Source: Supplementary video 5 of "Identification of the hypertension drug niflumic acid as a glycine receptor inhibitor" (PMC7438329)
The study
The authors put wild-type zebrafish embryos in solutions of approved drugs and other active molecules, touch them, and watch how they move. They also test selected drugs on glycine receptors expressed in Xenopus oocytes.

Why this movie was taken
It is one of a set filming single embryos at 48 h post-fertilization in control solution (1% DMSO) or in one of four drugs. Here the embryo was exposed to 500 µM niflumic acid, a cyclooxygenase inhibitor, for 30 min before the assay. Touch is delivered to the tail with forceps. There is one panel, filmed through a dissection microscope without fluorescent markers. The methods give high-speed recording at 200 frames per second, but a figure legend mentions 100 Hz frames, so the frame interval is uncertain. No clock or scale bar is visible in the first and last frames.

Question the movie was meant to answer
How does an embryo treated with this drug respond to a touch on the tail?

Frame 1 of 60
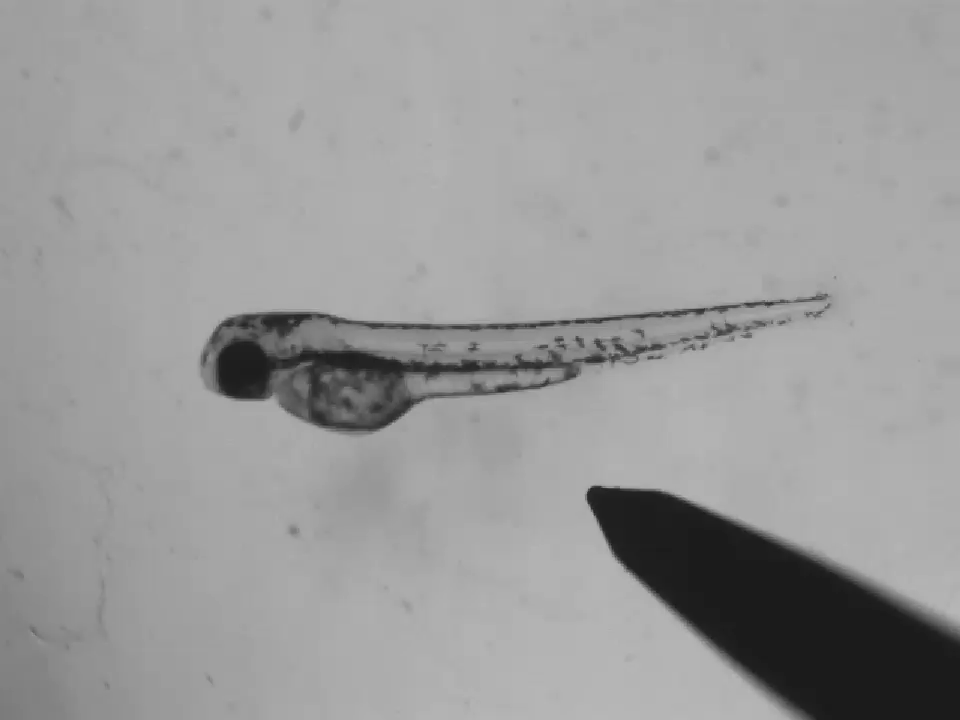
The touch-escape circuit of this 48-hour zebrafish embryo is at rest: the trunk lies straight on its side, the tail rises only slightly toward the dorsal side, and the forceps tip is still clear of the body, ventral to the tail. Melanophores line the back and the ventral trunk, and the eye, yolk and yolk extension look intact, so 30 minutes in niflumic acid has caused no gross deformity. One frame cannot show whether the embryo is excitable or moving spontaneously.

In zebrafish at this stage, touch on the tail excites Rohon-Beard sensory neurons in the dorsal spinal cord. Their signal reaches spinal interneurons and hindbrain reticulospinal neurons, including the Mauthner cells, which drive motor neurons and the segmented axial muscle. Commissural glycinergic interneurons silence the opposite side, so one flank contracts while the other relaxes; alternation then produces a fast bend followed by swimming.

The touch will test whether that left-right coordination survives the drug. Niflumic acid inhibits cyclooxygenase but is also known to block chloride channels and some glycine receptors. If crossed inhibition fails, both flanks should contract together and shorten the trunk; if sensory or motor drive fails, the response should be weak or absent.

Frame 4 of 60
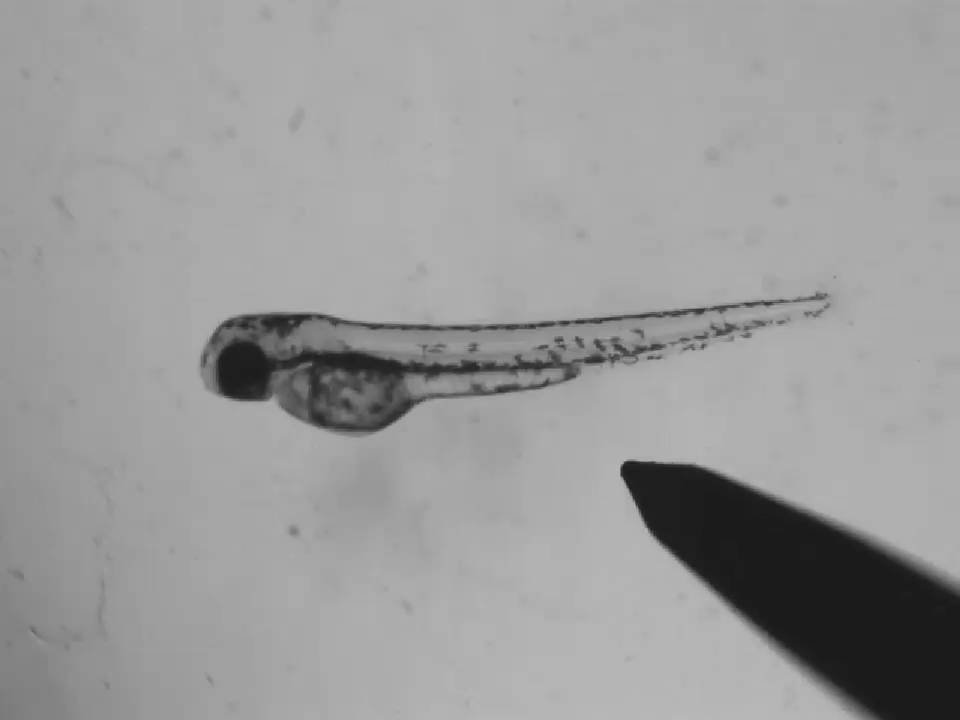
The embryo's motor system stays silent over these frames: head, yolk, trunk and tail tip hold their positions while the forceps move tailward and closer to the ventral side of the tail without reaching it. No flank muscle is visibly shortening, so the motor neurons are probably not driving any coordinated contraction yet.

The moving forceps push water ahead of them, and in zebrafish of this age lateral-line hair cells and skin sensory endings could in principle detect such flow. Here that stimulus, if it reaches the embryo at all, does not trigger an escape. The interval is only a few tens of milliseconds at the stated recording rates, so it gives a short baseline: it argues against ongoing convulsion or swimming at this moment, but cannot exclude occasional spontaneous movement. Because no contact has occurred, this stillness says nothing yet about whether niflumic acid has weakened touch sensation or crossed inhibition.

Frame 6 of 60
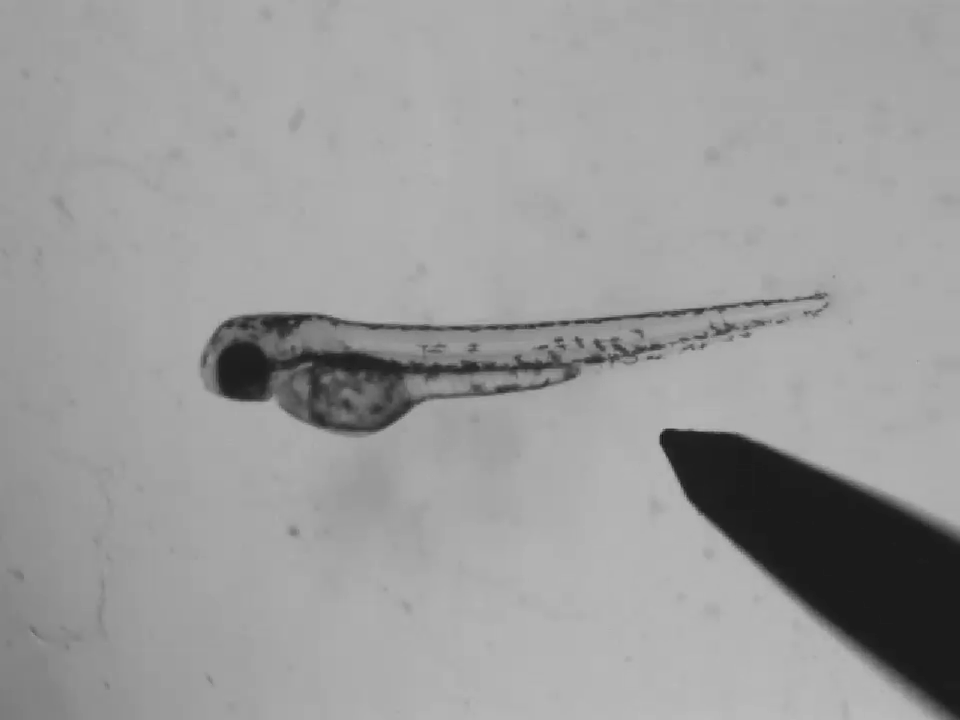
The embryo remains motionless, its touch circuit still unstimulated: head, yolk and every part of the trunk and tail keep their positions while the forceps tip closes in on the ventral side of the tail, leaving a clear gap of water. The axial muscle shows neither a one-sided bend nor a shortening of the whole trunk, so this slightly longer baseline gives no sign of spontaneous contraction in niflumic acid.

That quiet fits a healthy resting embryo, since zebrafish at 48 h are known to lie still for long periods between movements. It would also fit an embryo whose sensory or motor pathway the drug had depressed. Loss of glycinergic inhibition is not ruled out either, because that fault would probably show only once the motor network is driven. The three possibilities can be separated only after the tail is touched.

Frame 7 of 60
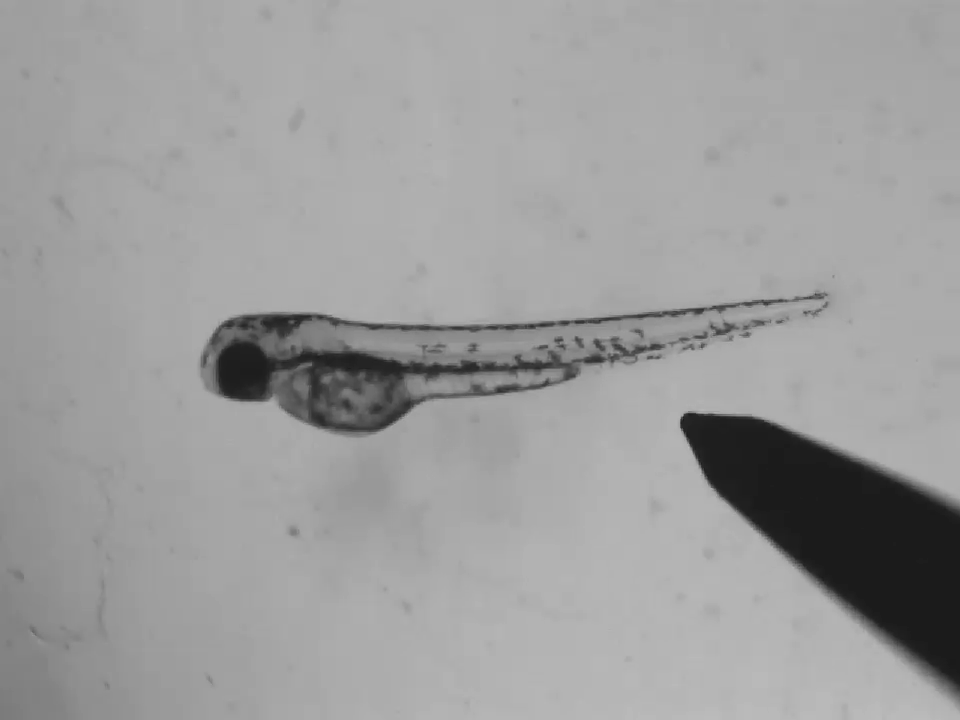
The embryo did not visibly change: its head, yolk, trunk and tail tip hold the same positions while the forceps slide toward the tail tip and slightly nearer its ventral edge, still separated from the skin by open water. With no contact, the Rohon-Beard endings in the tail skin have probably not been excited by touch, so the hindbrain and spinal motor circuit has had nothing to respond to.

The stillness therefore only extends the pre-touch baseline by one frame interval. It confirms that the approaching tool, and any water it displaces, is not enough to set off an escape or a two-sided contraction in this embryo. It does not favour intact, depressed or disinhibited circuitry over the others.

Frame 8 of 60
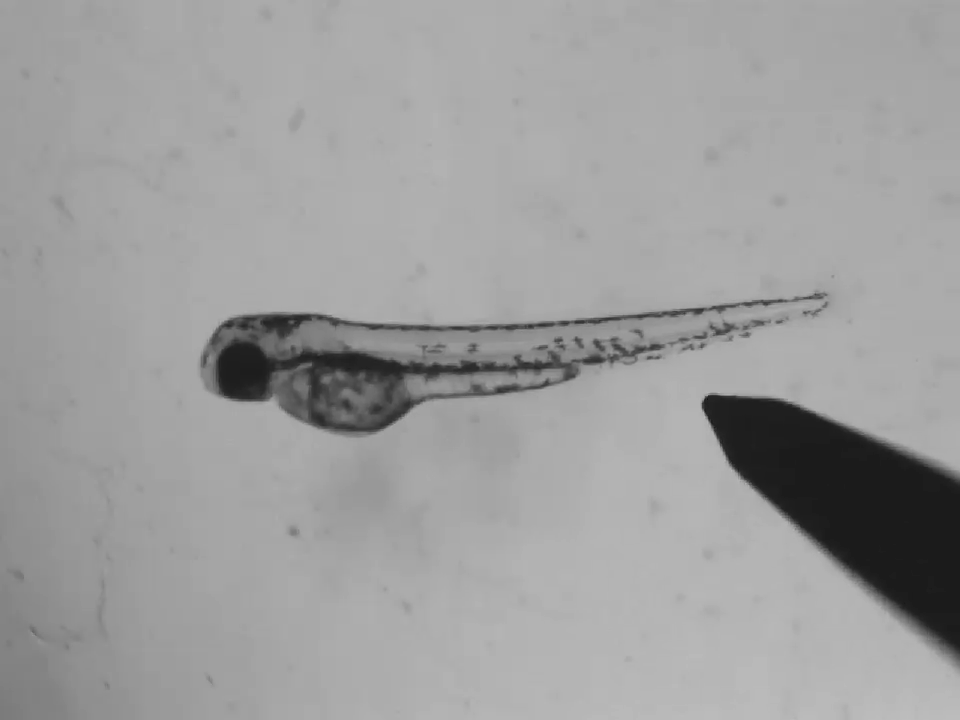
The embryo still shows no motor response: its head, trunk and tail tip keep the same outline while the forceps advance again toward the tail tip and its ventral edge, with open water remaining between metal and skin. The touch-sensitive endings in the tail have therefore not yet been pressed, and nothing suggests that the spinal motor network has been recruited on either flank.

This adds one more frame of pre-touch quiet and leaves the drug question open. What it does give is a clean starting posture, a straight trunk at full resting length, against which a one-sided bend, a two-sided shortening or a failure to respond can be judged once contact is made.

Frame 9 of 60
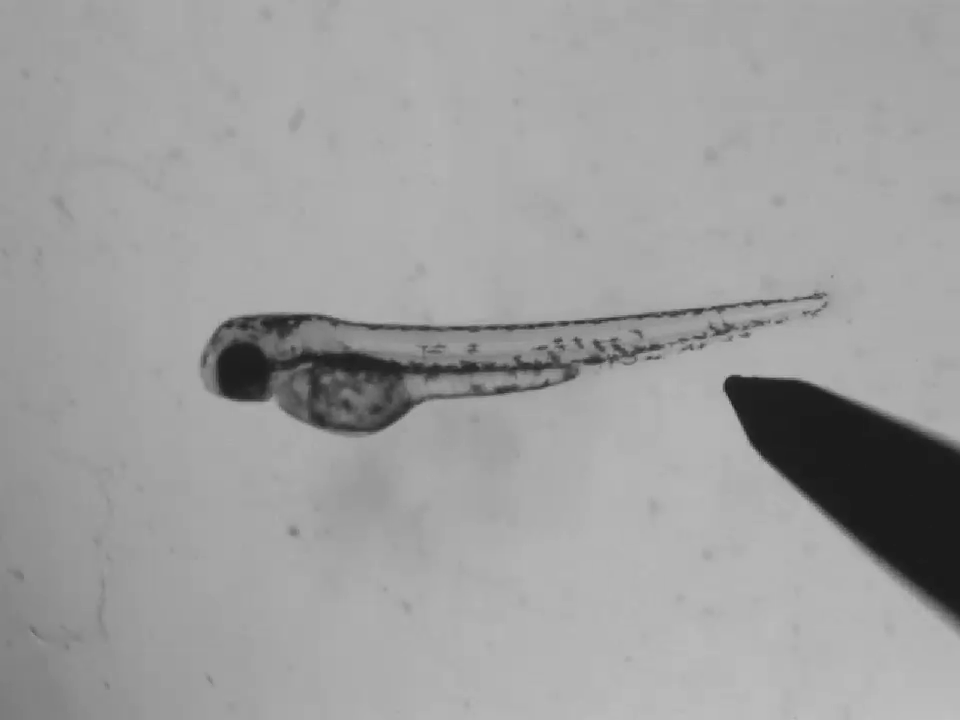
The embryo did not visibly change: trunk and tail keep the same straight outline, and neither flank shows contraction, while the forceps tip moves again toward the tail tip and nearer its ventral edge. Water still separates it from the body pigment. The tail's median fin fold is nearly transparent in this light and reaches beyond the melanophores, so the true gap to the skin is probably somewhat smaller than it looks. Even so, the tail is not dented or pushed aside, which argues that its touch endings have not yet been loaded.

The stillness therefore reflects an absent stimulus rather than a failed response, and it says nothing new about the drug's effect on sensation, motor drive or crossed inhibition.

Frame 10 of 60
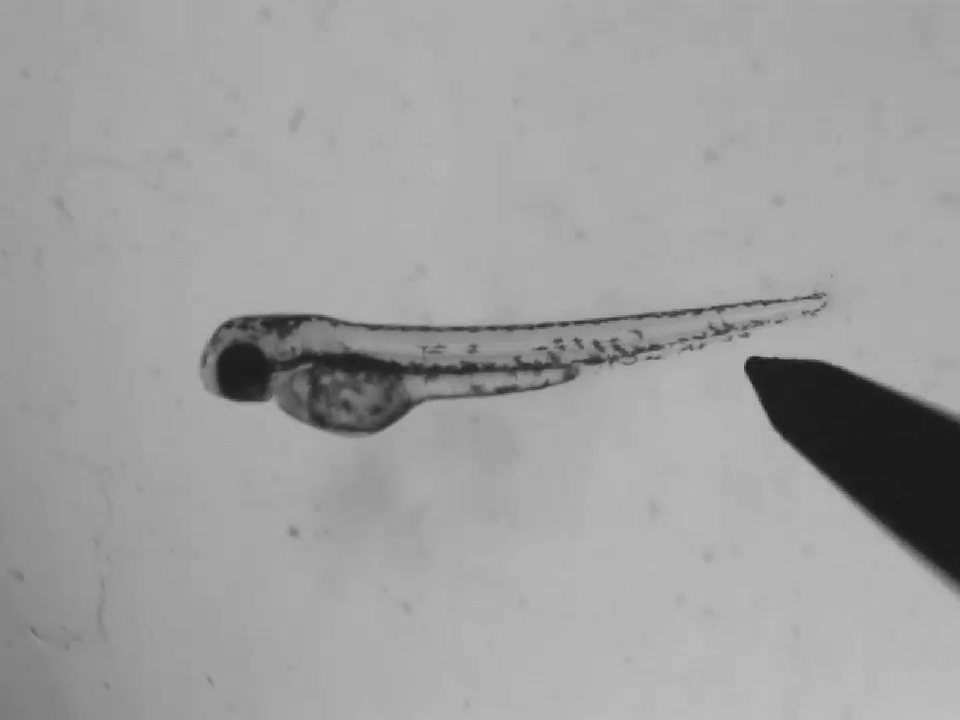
The embryo's motor system is still quiet: head, trunk and tail tip keep the same outline, and neither flank has shortened, as the forceps slide further toward the tail tip and leave only a narrow strip of water below the ventral pigment. The tool is now close enough that it could be nearing the transparent edge of the ventral fin fold, where sensory endings in the skin might be brushed before the muscular tail moves. The tail is not indented or displaced, so contact cannot be confirmed.

From here, stillness has to be read with the circuit's delay in mind. In zebrafish, signals need several milliseconds or more to pass from touch neurons through the hindbrain to muscle, comparable to one or two frames at the stated recording rates. Even a light first contact now would probably not show as movement yet, so this frame does not indicate a drug-weakened response.

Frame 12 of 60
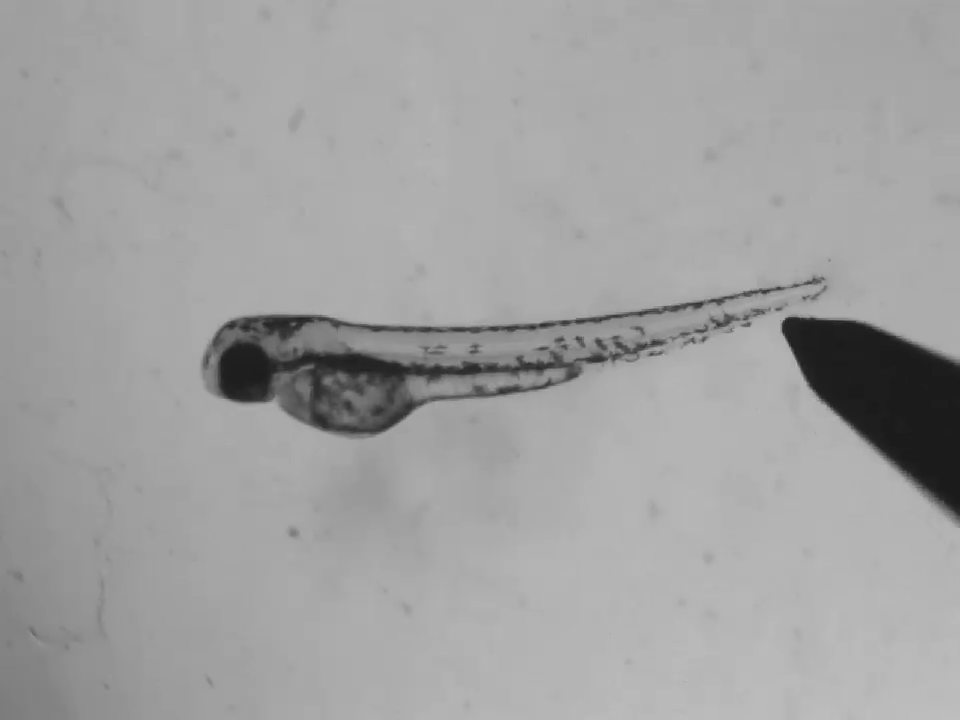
The forceps now appear to be loading the tail mechanically, so touch has probably begun. The tail holds almost still at first, then its rear part swings dorsally, away from the advancing metal, bending gently from about the end of the yolk extension. A thin gap remains between metal and ventral pigment, so the push is probably carried by the transparent fin fold or the water in front of the tool.

This looks passive. The embryo lies on its side, so a contraction of one flank should swing the tail mainly toward or away from the camera, or roll the body, rather than lift it within this plane. Two-sided contraction of dorsal muscle could lift it, but the trunk is not clearly shortened and the head shifts only marginally tailward, which simple tugging could explain. Rohon-Beard endings in the tail skin are probably being deformed and may be firing, but no motor output is evident yet.

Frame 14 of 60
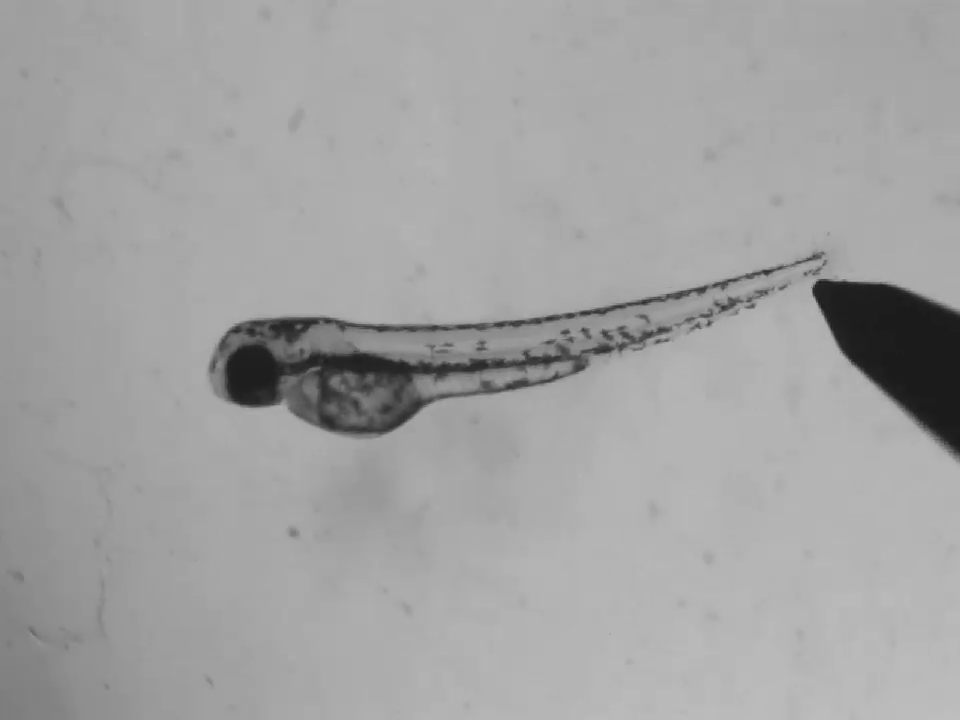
The forceps are still bending the tail dorsally, and the load now reaches the whole body, but neither flank shows an escape contraction. The rear tail rises first while the head stays put. In the latest frame the head, yolk and yolk extension move together a little tailward and the head dips slightly, as expected if the lifted tail draws and pivots a springy, loosely resting body. The distances from eye to yolk-extension end and from there to tail tip are almost unchanged, which argues against the marked trunk shortening expected if both sides contracted strongly.

The metal now lies against or just beside the ventral tail near its tip, so the touch neurons there are probably being excited strongly. The head's late movement could still include a weak first contraction of dorsal muscle. With contact only a few frames old, the lack of an evident C-bend may be ordinary circuit delay, so drug-weakened sensation or motor drive cannot yet be inferred.

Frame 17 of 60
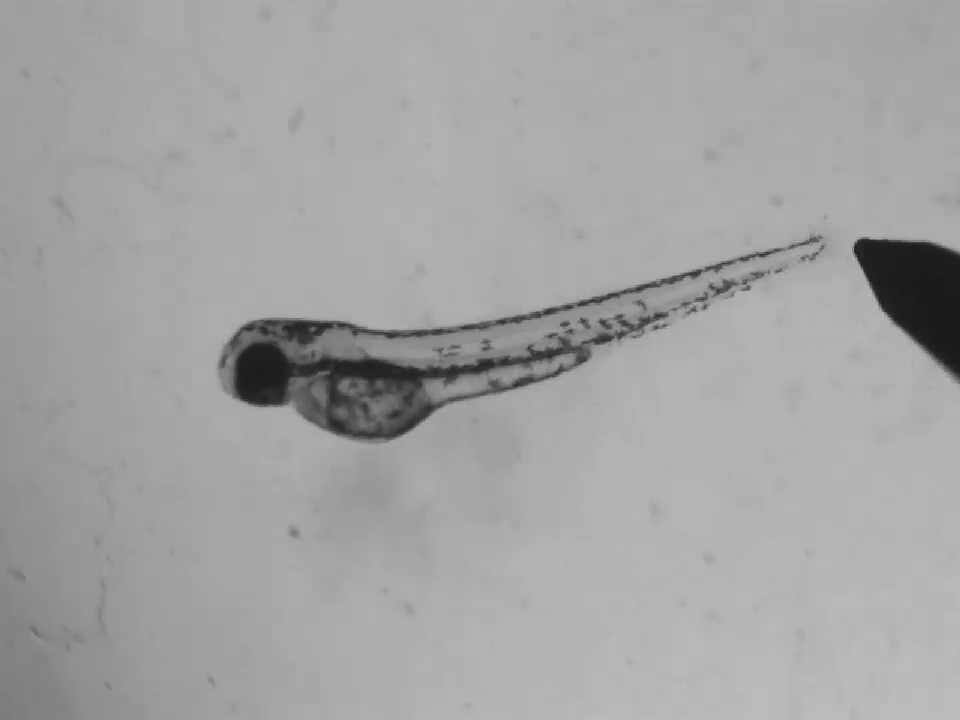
The embryo's axial muscle has probably begun to contract, weakly and on both sides. As the forceps slip past the tail tip and open a clear gap, the tail does not spring back. Instead, the head moves tailward while the tail tip stops rising quickly and edges headward, leaving the body about two percent shorter than at rest. A tug on the tail cannot draw both ends together. In the last two frames the pigment cells along the mid-trunk flank crowd four to five percent closer, which is tighter than before the touch, so recoil of a stretched body does not explain it. The trunk also flexes dorsally just behind the head, far from where the metal pushed.

A purely passive dorsal bend should lengthen the ventral edge, yet the yolk extension draws in by a percent or two. With no evident roll, this suggests that left and right myotomes are pulling together, as expected if commissural glycinergic inhibition is weakened. A one-sided bend toward or away from the camera could also foreshorten the trunk.

The contraction starts about four frames after the tail was first displaced. The untreated control embryo of this set begins its escape bend three to four frames after its tail moves, so the touch signal has probably reached trunk motor neurons here without much extra delay.

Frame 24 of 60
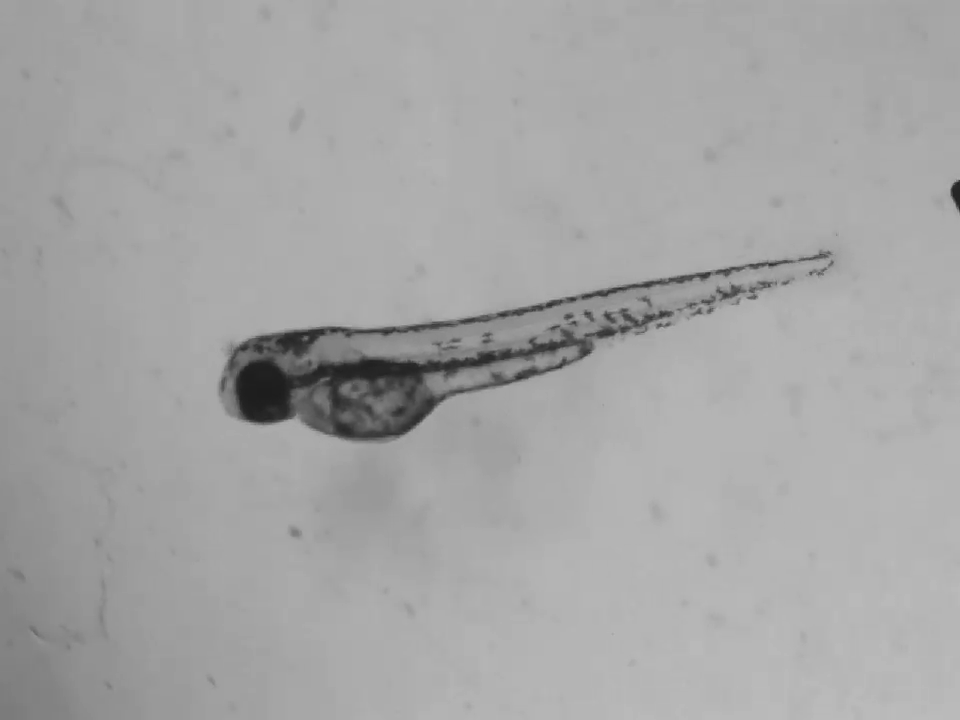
The embryo's axial muscle completes a brief shortening and lets go, without a sideways bend or swimming. Body length is shortest, by about two and a half percent, one frame after the forceps left the tail tip, and the tail base now draws in by about three percent, slightly later than the mid-trunk, so the pull seems to spread tailward. The hollow behind the head persists while the forceps retreat. The trunk then straightens within about two frames: the head dips ventrally, the tail falls part of the way back, and the mid-trunk recovers most of its length. The embryo then holds nearly still.

A pulse that begins promptly after touch, shortens the trunk below its resting length and ends while no metal touches the fish fits a short burst of drive to both flanks. Elastic recoil and residual water flow probably shape the return.

Zebrafish lacking functional glycine receptor clusters are known to contract both sides at once and shorten when touched (PMC4925712). The strychnine-treated embryo of this set takes up a similar posture after the same touch but shortens about eight percent and holds it for some ten frames. This embryo shows a smaller, shorter version, so partial disinhibition by niflumic acid is plausible but not proven by one fish.

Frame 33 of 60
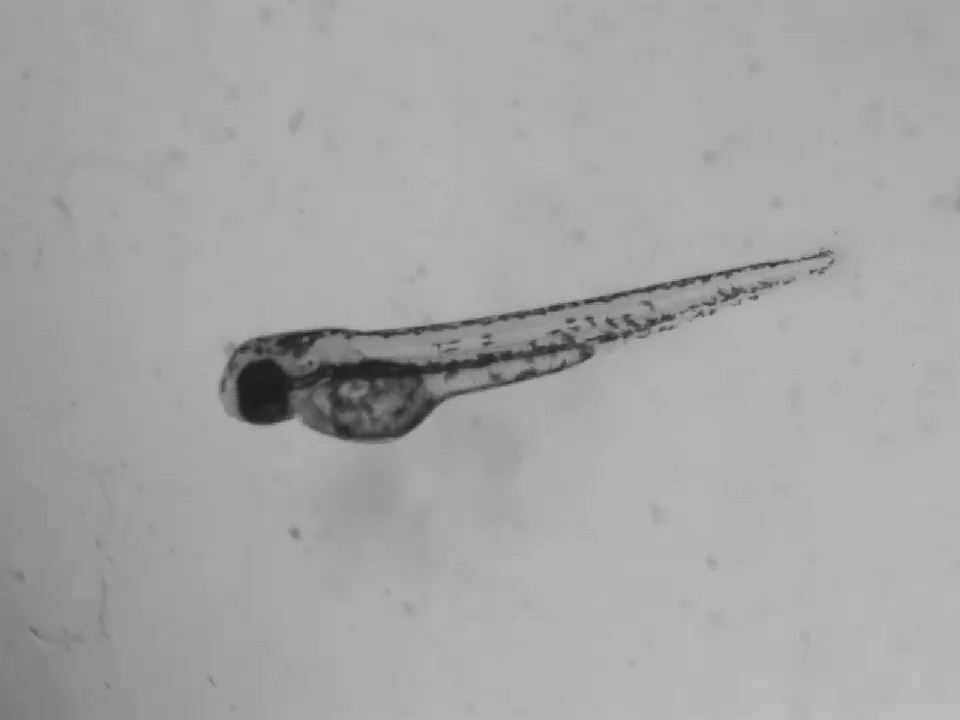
The embryo's motor system has gone quiet again, with no delayed escape, swimming or second shortening. Head, yolk and tail tip hold their places after the forceps leave. The mid-trunk eases over its last percent back toward resting length, and the dorsal edge of the rear trunk settles slightly ventrally over a few frames around the middle of the interval, which straightens the back a little. This is too slow and small for an escape bend, and is probably passive settling, a slight roll of the body or the last loss of muscle tone.

About 20 frames, or 100–200 ms at the stated rates, have passed since the tail was first displaced. Within a shorter span after its touch, the control embryo of this set bends to alternate sides and swims almost out of view, so ordinary circuit delay does not explain the missing escape. What this touch evoked was a prompt, weak shortening, probably on both sides, with no left-right alternation after it. That pattern fits reduced crossed inhibition better than failed touch sensation, because motor neurons were apparently reached in time. Its small size still leaves room for weak motor drive or a light touch.

